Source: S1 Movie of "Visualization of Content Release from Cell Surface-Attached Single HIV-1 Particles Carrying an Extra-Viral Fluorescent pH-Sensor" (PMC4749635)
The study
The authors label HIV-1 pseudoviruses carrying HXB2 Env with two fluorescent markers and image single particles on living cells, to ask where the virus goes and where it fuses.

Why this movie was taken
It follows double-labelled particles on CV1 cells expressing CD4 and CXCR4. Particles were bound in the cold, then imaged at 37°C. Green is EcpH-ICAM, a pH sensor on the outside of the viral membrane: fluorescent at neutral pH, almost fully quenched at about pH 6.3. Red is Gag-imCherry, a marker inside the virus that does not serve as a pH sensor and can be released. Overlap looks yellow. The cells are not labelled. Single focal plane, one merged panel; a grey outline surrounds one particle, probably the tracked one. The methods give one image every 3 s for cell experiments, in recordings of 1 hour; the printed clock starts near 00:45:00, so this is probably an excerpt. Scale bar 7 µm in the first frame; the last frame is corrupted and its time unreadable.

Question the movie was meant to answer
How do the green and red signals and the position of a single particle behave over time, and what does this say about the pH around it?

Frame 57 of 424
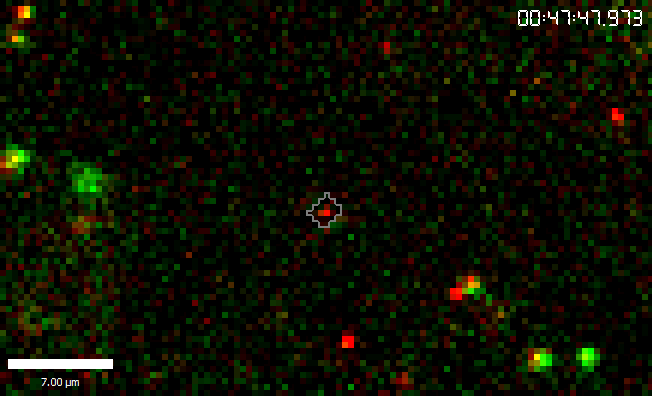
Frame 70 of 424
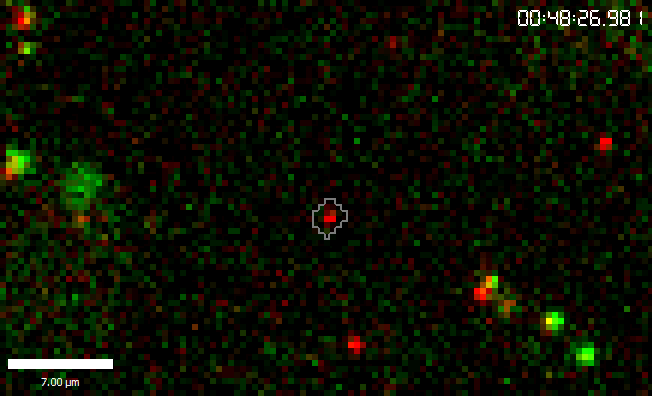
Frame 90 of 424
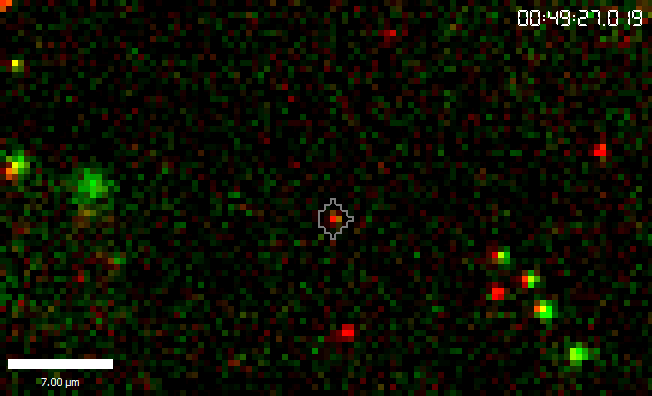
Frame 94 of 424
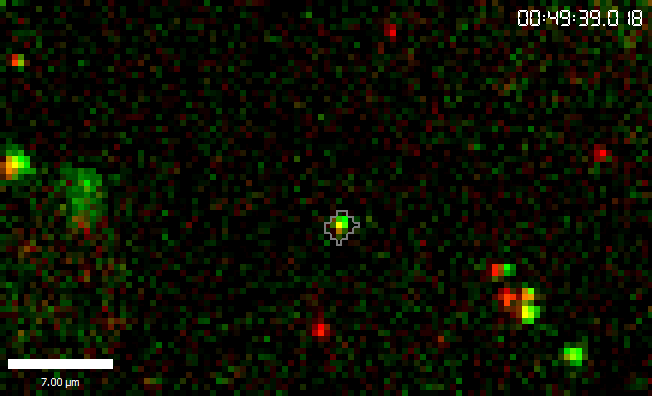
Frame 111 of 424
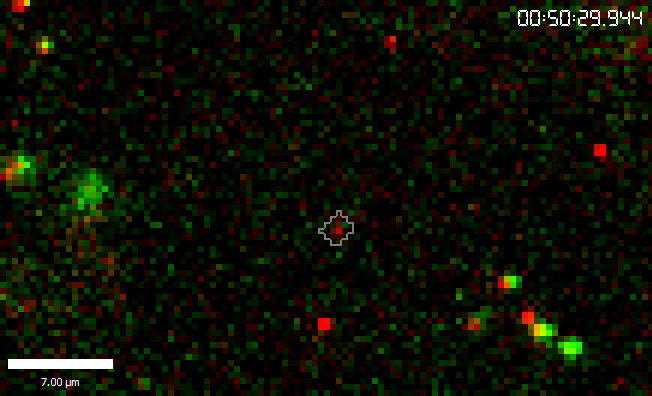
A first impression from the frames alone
Two reversals of acid quenching in one confined carrier: recovery within one image, slower loss. Frames: EcpH-ICAM fades over about 15 s (47:33-47:48), returns within one 3 s interval (frames 90-91), is gone by frame 97, returns within one interval (171-172), and fades again over 6-9 s (182-185). Gag-imCherry shows no matching change, and neighbours keep their sensor. Established: the sensor reports pH outside the viral membrane, and V-ATPase pumping lowers lumen pH gradually. Inference: abrupt neutralisation followed by graded re-acidification fits brief opening of the endosome to the medium (kiss-and-run), fusion with a neutral vesicle, or a sudden proton leak. Simple one-way maturation does not produce it. The background does not mention reversals, though the authors may have described them. One particle only.

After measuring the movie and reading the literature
A virus shuttles between acidic and neutral surroundings
One HIV-like particle on a living cell lost its acid-sensitive green glow, regained it twice within a single 3-second interval and lost it again each time; the paper films, plots and explains this as virus trips back to the cell surface.

A virus carrying a pH sensor on its outside should go dark once when taken into an acidifying compartment. The outlined particle (1 of 1) goes dark, recovers twice and goes dark again, while its internal red marker persists. Green falls from about 42,000 to 2,900 units, returns to 45,800 for four images, falls, returns to 54,200 for eleven images and falls for good; red stays between 22,900 and 28,500. Both recoveries take one interval; all three losses take longer.

The obvious artefacts fail. Background is steady, no frames repeat, and green returns with the same mean offset to red. No green spot approaches or leaves in plane, and empty spots never reach a quarter of the recovery signal. A second candidate blinker was a tracker swap. The outlined particles in the other two movies show no cycle (0 of 2), though the glass movie is too sparsely sampled to exclude short blinks.

Some measurements weaken the first reader's wording. The first loss takes about 18 s, but the later two take 6-9 s, with most of the fall in one interval. Weak green bumps occur in the dark phases. Two control tracks were partly spoiled by crowding.

What is seen is a sensor switching off and on. The best explanation, inferred, is exposure to neutral surroundings, most likely the medium, followed by enclosure and acidification. Nothing here tests whether the bright phase is open to the outside. A neutral internal vesicle remains possible, and full release cannot be separated from brief opening of one carrier.

None of this is new to the source paper. Figure 4 shows and plots this particle with three quenching events. The authors call it blinking, contrast the slow first loss with fast recovery, attribute recovery to one-step exocytosis and report that bafilomycin abolishes it. They count 17 of 3,191 and 19 of 592 particles, and 0 of 1,455 without CD4. Figure 2A draws the recycling, including direct return to an acidic endosome. The nearest earlier paper saw the same with avian retrovirus pseudotypes; resealing carriers are known for transferrin receptor.

A small point remains: the quick later losses would suit a resealing carrier. But the paper's other examples differ: Figure 4C has a gradual later loss, and Figure 4D a slow recovery with an abrupt final loss. So it is a property of one particle, not a rule. The first reader observed well, but this is the movie's published message.

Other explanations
1) Fusion with, or transfer to, a neutral internal vesicle: about 17%. For: could be equally fast; PMC3024281 keeps this option. Against: recovery to at least the starting brightness, whereas that paper links partial recovery to internal compartments. 
2) Sudden proton leak or pump failure: about 3%. Not excluded by pixels; no positive evidence. 
3) A second green particle under the outline: about 2%. Against: constant green-red offset, no approaching or leaving spot, no red gain. A particle arriving and leaving along the optical axis cannot be excluded in a single plane. 
4) Focus loss or fluorophore blinking: about 2%. Against: red and most neighbours persist; bafilomycin and CD4 dependence in the paper. The glass movie is a weak test because of its one-minute sampling. 
5) Display or exposure change: under 1%; background is constant.

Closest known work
PMC4749635 (source, opened): the same particle, curves, asymmetry and essentially the same explanation. 
Nearest other paper, PMC3024281 (opened at matching passages): the same sensor on avian retrovirus pseudotypes in CV-1 cells; under 1% of quenched particles recover and re-quench, explained by surface recycling or neutral compartments. Differs in virus, receptor and commonly partial recovery. 
PMC4217495 (opened at matching passages): transferrin receptor carriers in neurons open, reseal, re-acidify and reopen at one spot, with an mCherry reference and bafilomycin test. Differs: receptor cargo, no virus. 
PMC10510587: opened with search terms only, no match. PMC4065388: likewise, no relevant result. 
Left as new: nothing about reversal or its asymmetry; at most the quick second and third losses of this one particle, visible in Fig 4B and not discussed in the passages read.

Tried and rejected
Tested and set aside: repeated frames, exposure change, lateral jump, second green particle arriving in plane, chance bright noise, a second blinking particle at the left, which proved a tracker swap. Automated reversal search gave only threshold flicker in dim tracks and identity swaps, so no rate is drawn from it. The brighter second recovery (1.29 times by sum, p = 3.5e-6, but frames are autocorrelated; 1.33 by fit; also higher in Fig 4B) is not read as a pH difference because of clipping, unknown axial position and n = 1.

